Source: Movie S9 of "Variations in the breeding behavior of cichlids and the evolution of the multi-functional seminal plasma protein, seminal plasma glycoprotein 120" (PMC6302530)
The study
The authors compare cichlids, mainly from Lake Tanganyika, that fertilise their eggs in different ways, and study the seminal plasma glycoprotein SPP120. In one set of tests they add recombinant SPP120, or parts of it, to live sperm under the microscope and assess swimming and clumping.

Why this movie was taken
It is the buffer control for the sperm motility tests. According to the methods, Mozambique tilapia (Oreochromis mossambicus) sperm are suspended in 30 µl of activation solution (50 mM NaCl, 10 mM CaCl2, 10 mM HEPES, pH 8.0) on albumin-coated glass, and 3 µl of test solution is added. Here that is Tris buffer (the protein carrier, 50 mM Tris-HCl, pH 8.0) without SPP120. Motility was scored before and 30 s after addition. There is no fluorescent marker; the methods state dark-field illumination, though the frames have a grey background. One field is shown, with a text panel at right. No clock or scale bar is visible; the moment of addition is not stated.

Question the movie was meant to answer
How do the sperm behave when buffer without the protein is added?

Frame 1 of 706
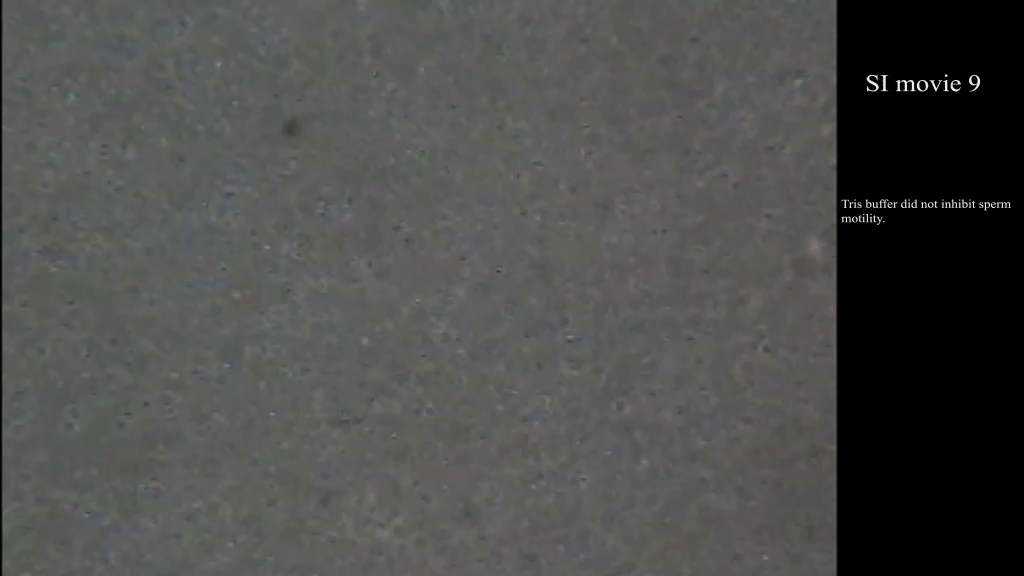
The system is a suspension of Mozambique tilapia sperm, each a free-living cell with a small head carrying the DNA, a short midpiece with mitochondria, and a flagellum whose dynein motors burn ATP to bend it. From other work, tilapia sperm are held quiet in the male tract and start swimming when released into a medium of different osmolality, with a rise in calcium inside the cell helping to switch on the flagellum. The activation solution here, dilute in salt but rich in calcium, should provide both cues, and the albumin coat helps keep cells from sticking to the glass.

Seminal plasma proteins can modify this response, and the wider experiment asks whether SPP120 slows or clumps sperm. This control asks whether its Tris carrier does so alone, by diluting the medium or altering its ions.

The sperm are now numerous and dispersed: tiny specks, probably mostly heads, lie scattered as separate points across the field, with no obvious large clump. Flagella are not resolved, so swimming must be judged from head displacement in later frames. The panel's statement that Tris did not inhibit motility is the authors' conclusion; this single frame cannot test it, nor show whether buffer has been added.

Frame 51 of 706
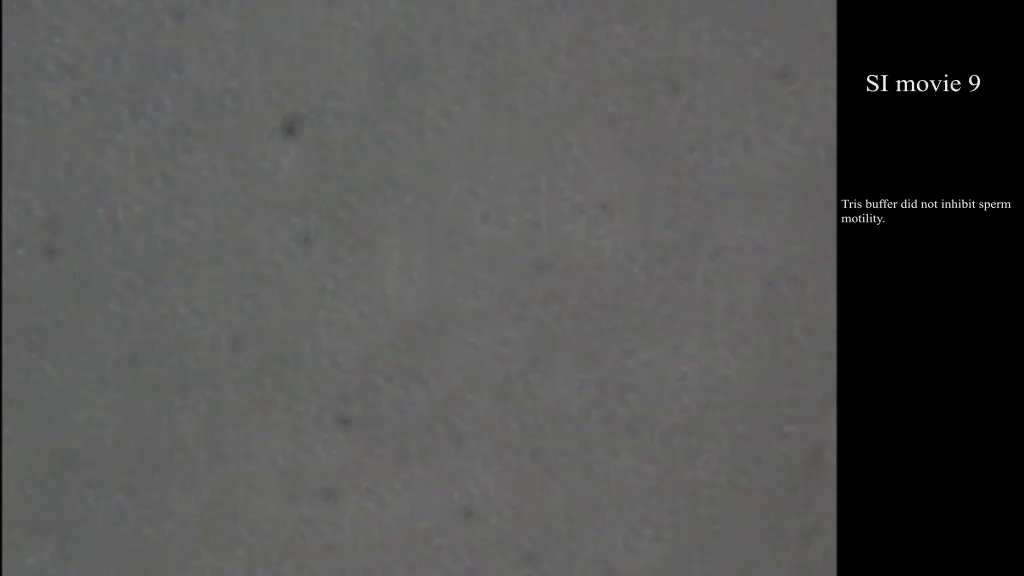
The sperm probably swim actively at first, then are swept along or out of focus as the liquid around them is suddenly disturbed. Early in the interval the cells stay dispersed, and their pattern keeps changing, while a larger pale body near the edge of the field drifts only slightly. A few heads can be followed from one view to the next, about one head-width every two frames, which fits dynein-driven swimming by individual cells. Many other specks shift slowly, with a shared lean, so part of the population may be passive or only drifting; the field is too crowded to say how large a part.

The heads are still sharp at frame 41. By frame 43 they have given way to faint oblique streaks, and by frame 51 the field is nearly featureless. So abrupt a change across all the cells suggests bulk flow and a shift in focus, probably as the Tris drop goes in: companion SPP120 movies, whose panels put addition at 2 s, begin with the same sudden blur. It does not show that the sperm stopped, died or clumped. The few dark spots that remain hold fixed positions, and the most conspicuous recurs at the same place in those companion movies, so they are dirt in the optics, not immotile sperm. The response to Tris cannot yet be judged.

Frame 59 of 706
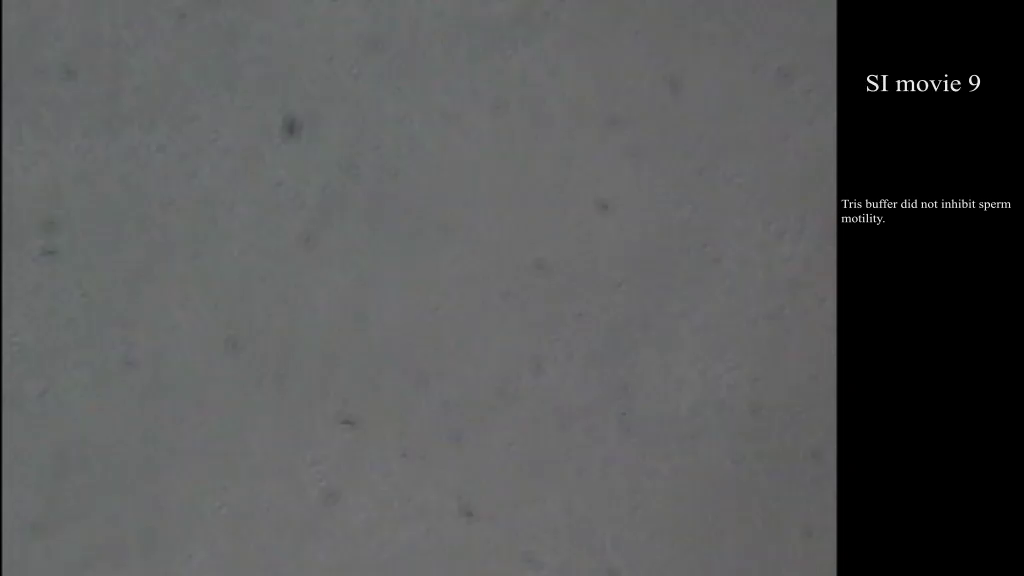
The sperm are probably still being jostled while the Tris drop goes in, so their own swimming cannot be separated from the disturbance of the liquid. Faint ring-like outlines scattered across the field near frame 52 are probably out-of-focus heads, which would mean the cells remain suspended. By frame 55 these are lost as the field brightens strongly and a broad shadow covers one corner; the shadow has gone by frame 57. A pipette tip or the curved edge of the drop passing through the light path could do this. The companion SPP120 movies show the same order, a sudden blur and then a brightening a few frames later, around the addition their panels state. The drop therefore probably goes in between about frames 43 and 59.

By frame 59 a few tiny specks reappear in patches, probably sperm returning toward focus as the liquid settles. Their scarcity is not evidence of death or clumping. The larger dark spots keep their places throughout the upheaval, as dirt in the optics would. Motility in Tris remains untested.

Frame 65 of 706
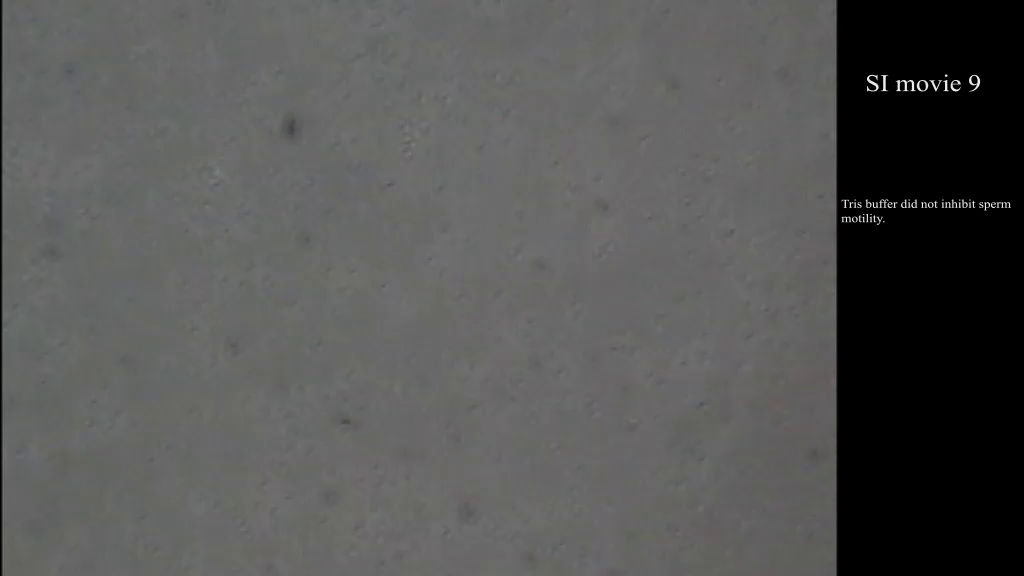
The sperm are still present in large numbers and mostly separate, so the upheaval neither cleared them away nor packed them into a mass. Blurred outlines appear across the field at frame 60, and by frames 64 and 65 they have sharpened into many discrete specks, probably heads. All the cells reappear together within a few frames, which fits the liquid settling and focus being recovered rather than sperm swimming in or restarting their flagella. This supports the earlier reading that their disappearance was optical.

A few small groups of heads lie close together. They could be chance neighbours or loose contacts, and only their persistence would suggest sticking. Some of these groups keep their places from frame 64 to 65, but so short a gap cannot separate slow or stopped cells from swimmers that have barely moved. If the Tris drop is now in, as seems probable, it caused no obvious mass clumping at once; whether dynein still drives swimming is not yet shown.

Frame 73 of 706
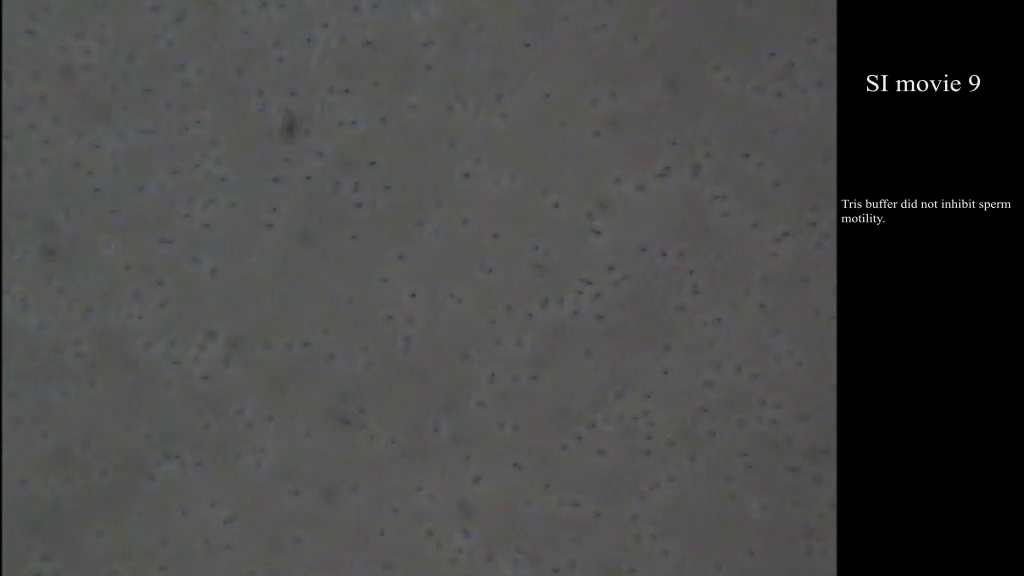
The sperm remain plentiful and mostly single, now with the clearest view of their heads since the disturbance began. At frame 68 the field brightens and heads show only in patches; by frame 72 it has darkened and sharp heads are spread throughout. Cells cannot multiply, and this many are unlikely to have swum in together, so refocusing, changed lighting or settling liquid probably brought them into view. Repeated brightening also follows the addition in the companion SPP120 movies, so it is probably part of handling and mixing and need not mean that the Tris goes in this late.

The close groups seen at frame 65 are not recognisable in the same places now, so they give no evidence of lasting attachment, though flow or focus could also have broken up the pattern. Loose neighbours remain, but no dense aggregate. Heads keep essentially the same places from frame 72 to 73, too brief a gap to call them immotile. Dynein-driven swimming in Tris can be judged only if these heads now shift independently while focus holds.

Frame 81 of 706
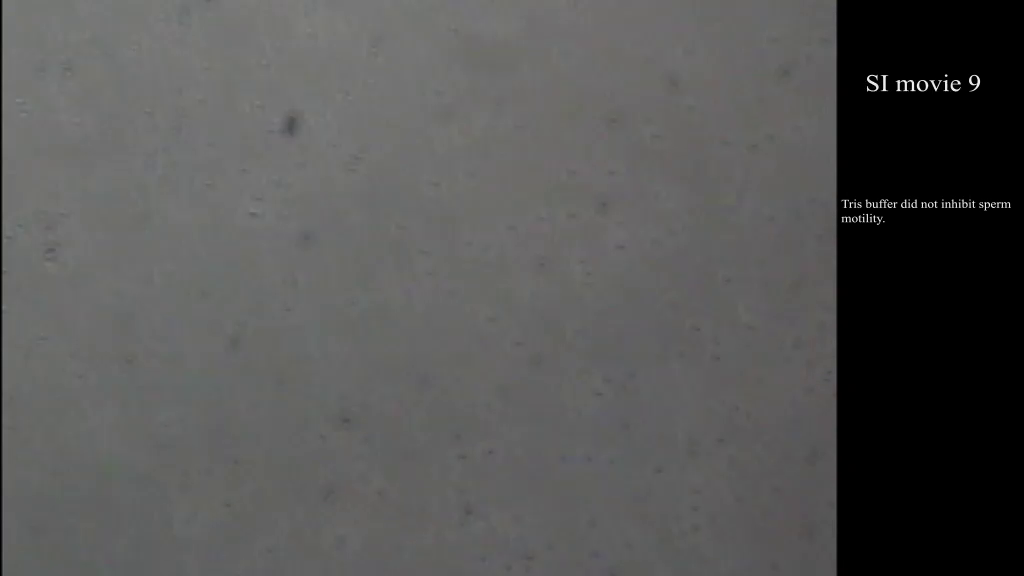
The sperm drop out of clear view again, probably because the liquid or the focus is still being disturbed, so the steady view needed to judge swimming has not arrived. By frame 76 the sharp heads have softened into faint rings over a brighter field, and by frames 80 and 81 only sparse specks remain. The fading involves cells across the whole field within a few frames. Sperm whose flagella had stopped would stay visible as still heads, and clumped sperm would leave dense bodies, but neither is seen.

If the Tris drop is in, its chemistry should be mild: fully mixed, 3 µl in 30 µl lowers sodium and calcium by only about a tenth, with both solutions at pH 8.0. The added volume could, however, stir the cells and lift them out of the focal plane. That is a guess, and the repeated upheaval still leaves the time of addition uncertain and motility in Tris untested.

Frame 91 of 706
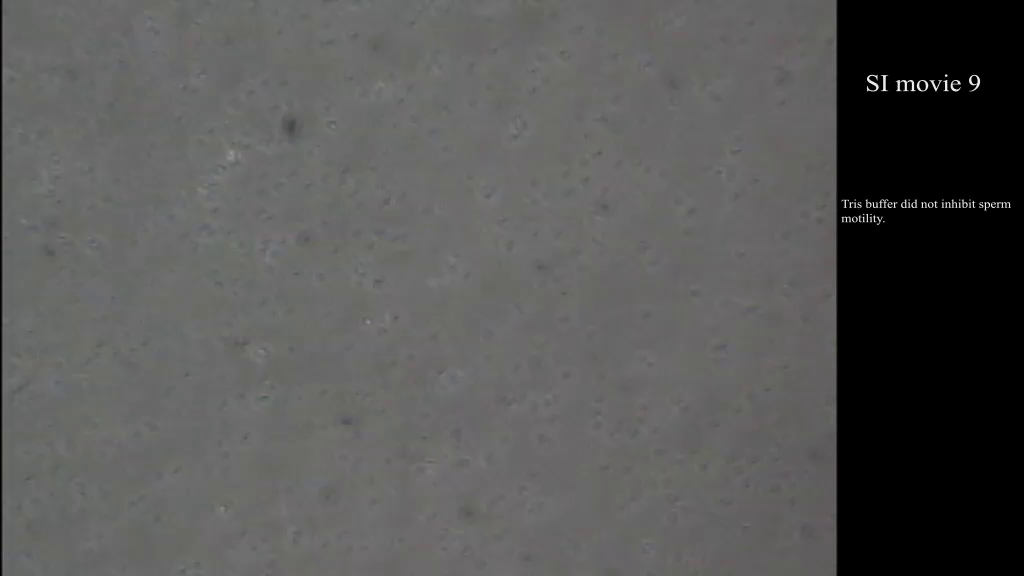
The sperm are being carried passively by moving liquid, which for now masks whatever their own flagella are doing. At frame 83 the field brightens sharply and heads toward one side are drawn into short streaks lying nearly parallel. Parallel streaks appear again at frames 88 and 89. Swimmers driven by their own dynein would head in many directions, so a shared direction points to bulk flow, or to movement of the slide, since dirt in the optics would stay fixed either way. This third strong brightening, after those near frames 55 and 69, suggests that a pipette or the settling drop is still disturbing the sample after the Tris has probably gone in.

By frame 91 most cells are compact specks or faint rings again, numerous and spread throughout, so the drift has probably slowed. A few brighter patches hold neighbouring cells, but no dense aggregate is evident. The sperm have come through the stirring dispersed; their motility in Tris is still unproven.

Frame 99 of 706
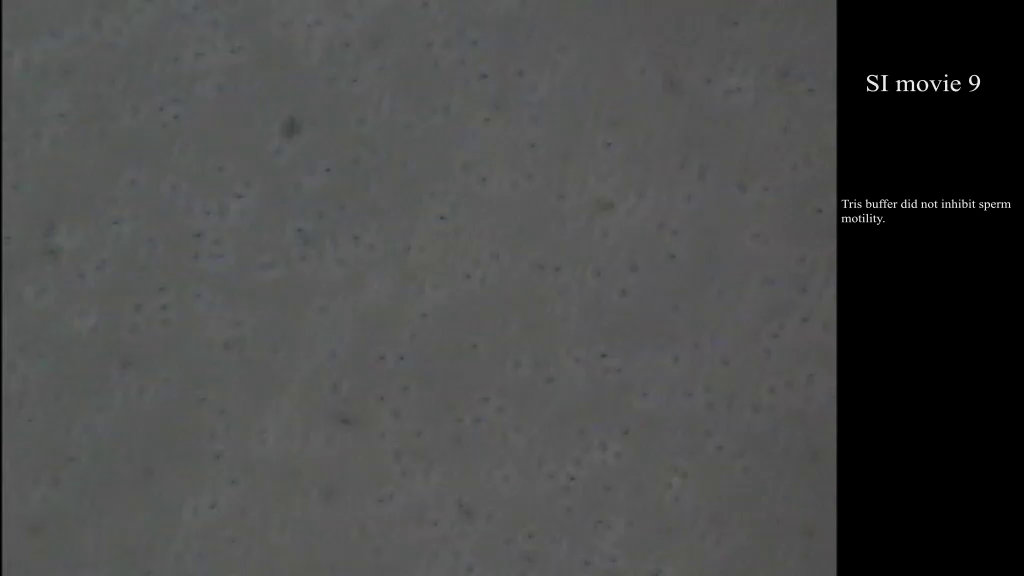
The sperm go through one more round of disturbance and come out as dispersed single cells, so the stirring has neither packed them together nor removed them. At frame 92 many heads are short, roughly parallel streaks, so the earlier note's suggestion that drift had slowed by frame 91 was premature. By frames 95 to 97 the field has brightened and almost all the cells are lost, leaving mainly the fixed dirt. By frame 99 it has darkened, and many compact heads are back throughout the field.

This fourth brightening, weaker than those before it, again probably reflects handling of the drop, with the cells lifted out of focus and then recovered. The round heads at frame 99 suggest that shared drift has eased, but they don't show whether flagella are beating. A few neighbours sit close, with clear space between most cells, so there is no sign of mass clumping. Motility in Tris remains untested.

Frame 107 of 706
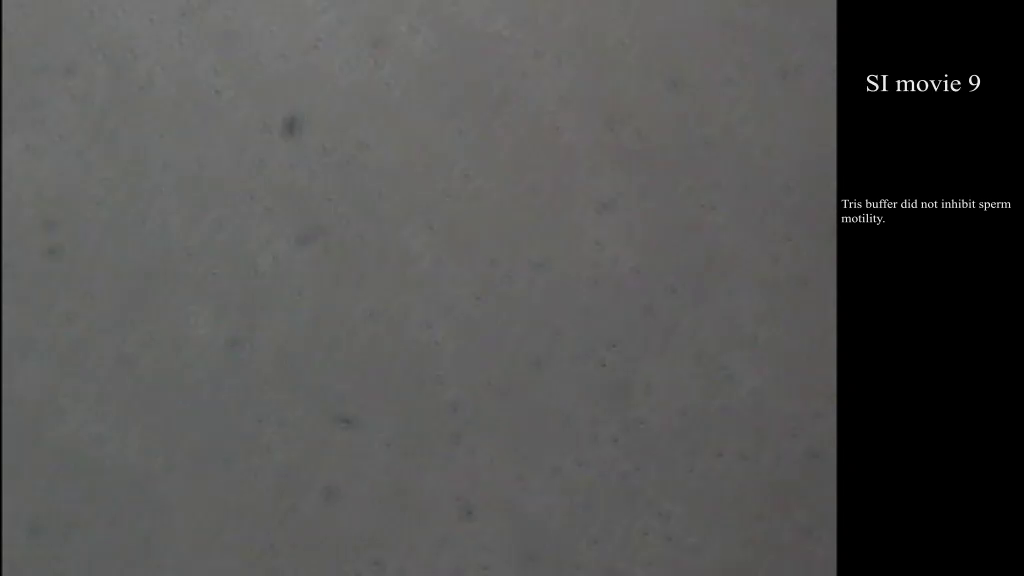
The sperm are still being pushed about by the liquid, and again come into view as scattered single cells before being lost. At frame 100 separate heads fill the field, more than at frame 99, and they are still plentiful at frame 103. One frame later their pattern is different and many heads are slightly drawn out at a similar slant. That shared slant points to flow or slide movement rather than flagellar swimming, where each cell would take its own course. By frame 107 the field has brightened a little and only faint specks and the fixed dirt remain.

Brightening and loss of the cells have now recurred several times, which fits mixing or refocusing continuing after the drop goes in. Neighbours in the clear frames are mostly separate, so this stirring has left no visible mass clumping. The loss at frame 107 says nothing about whether dynein is still working, and motility in Tris remains untested.

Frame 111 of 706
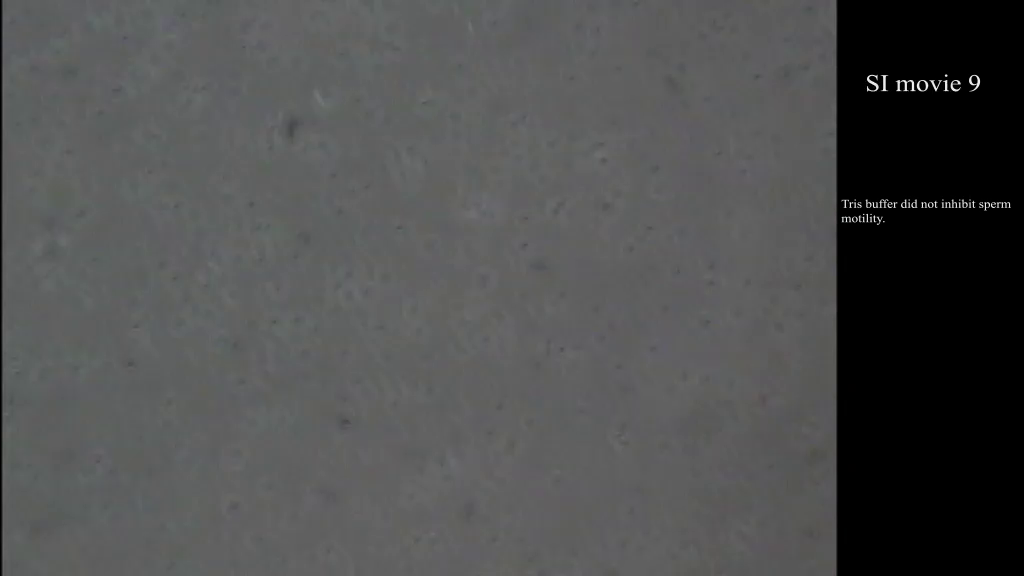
The sperm are still being carried and refocused with the liquid, and they begin to come back into view without having massed together. At frame 108 the field brightens sharply and almost all heads are lost. Only faint slanted streaks remain toward one corner, and their common slant again fits flow or slide movement rather than cells steering themselves. By frame 111 the field has darkened and many small specks, with pale, blurred arcs among them, are spread throughout, probably heads lying at or slightly out of focus.

The pale arcs gather in loose patches, some as short parallel rows. These are more likely drifting or defocused cells smeared during exposure than sperm bound to one another, and no dense body accompanies them. Flagellar beating could add to the blur but cannot be separated from drift here, so whether the sperm keep swimming in Tris remains untested.

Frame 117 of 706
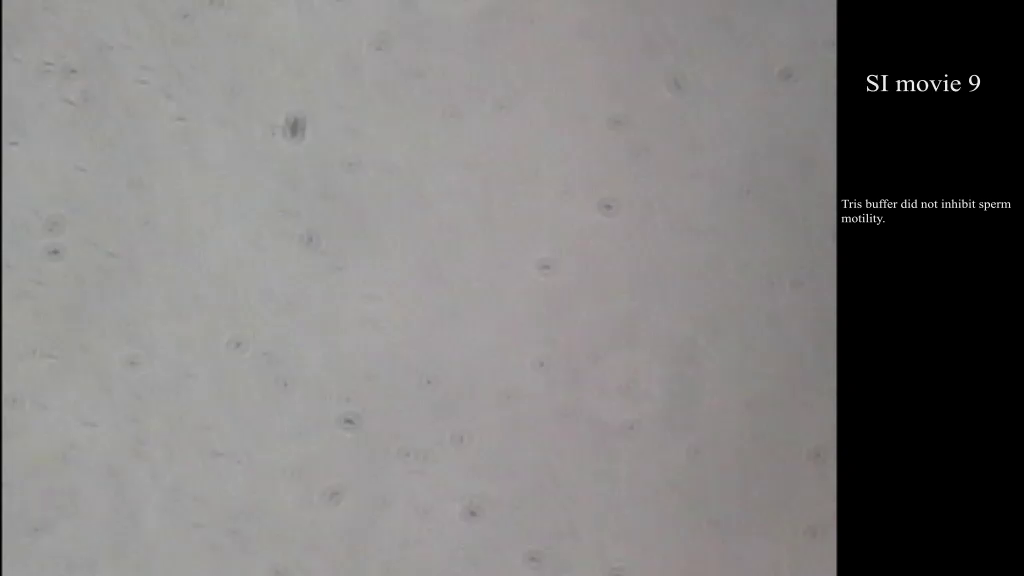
The sperm go through another round of stirring, with a clear view of dispersed cells before flow takes over again. At frame 112 compact heads fill the field, mostly as single cells with space between them, so the pale, patchy arcs of frame 111 were smear or defocus and not the start of clumping. By frame 115 many heads are fainter or drawn out, and at frame 116 the field brightens and nearly all are lost. The few cells left, toward one side, are short streaks at a similar slant, which again fits shared flow or slide movement, not flagella steering each cell.

The ringed spots left in the bright field match the fixed dirt, so they are not stopped sperm. The streaks keep the same places from frame 116 to 117, probably because the image is repeated, so this too is not evidence of stopped sperm. Motility in Tris remains untested.

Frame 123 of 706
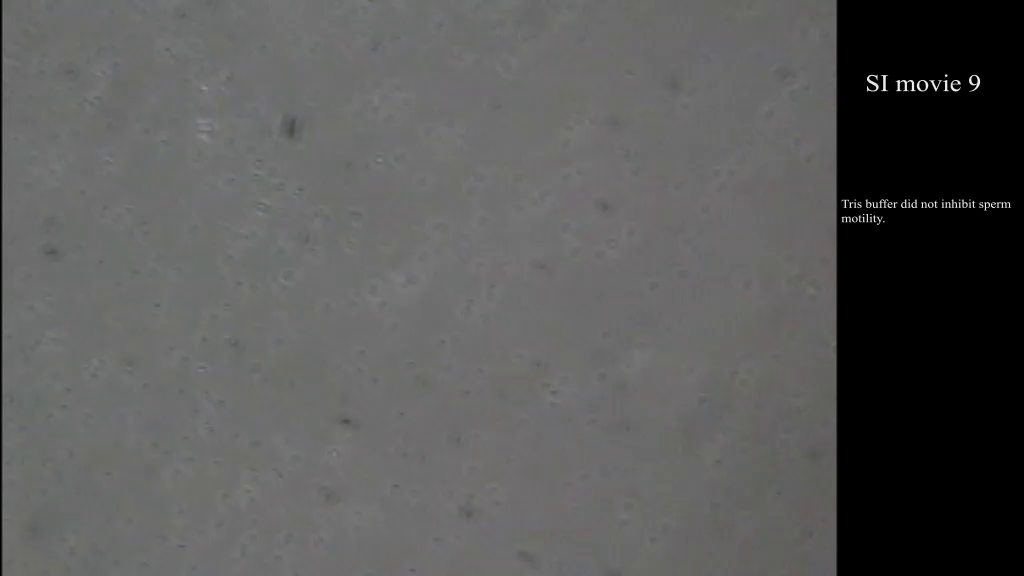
The sperm come back into view as scattered cells suspended at different depths, so another round of stirring has neither removed them nor packed them together. The field darkens by frame 119, with only a faint pale texture. Small specks and rings emerge by frame 120, and by frame 123 they are plentiful throughout. Compact specks are probably heads near focus, and the pale rings of various sizes heads above or below it, since these rings do not sit on the fixed dirt.

At frame 123 most heads are round, while a few in one region appear doubled or as stacked short bars. Those cells are probably moving during exposure, by local flow or by their own flagella; the picture cannot say which. Loose groups remain, with no dense aggregate. Easing of the shared drift brings a motility test closer, but dynein-driven swimming in Tris is still not shown.

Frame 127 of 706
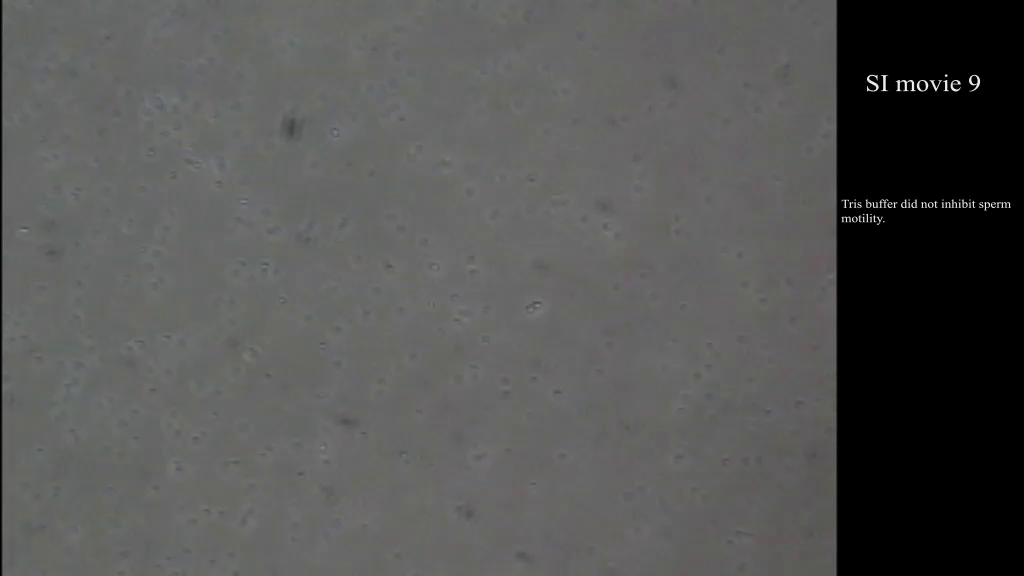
The sperm stay in view as dispersed, mostly single cells while the field no longer brightens, so the stirring has probably eased for now. By frame 127 compact heads are spread more evenly, and the large pale rings of frame 123 are fewer, which suggests more cells now lie near the focal plane.

The heads form different patterns at frames 123, 124 and 127, while the fixed dirt holds its place, so the cells are moving relative to the optics. Most heads stay round, with little of the shared streaking seen in earlier rounds. This leaves room for dynein-driven swimming, but no head can be matched between samples, and residual flow, slide movement or cells changing depth could also reshuffle them.

One bright pair of heads sits close together near the middle of the field, perhaps by chance overlap; only persistence would suggest sticking. No dense aggregate has formed, and motility in Tris is still not demonstrated.

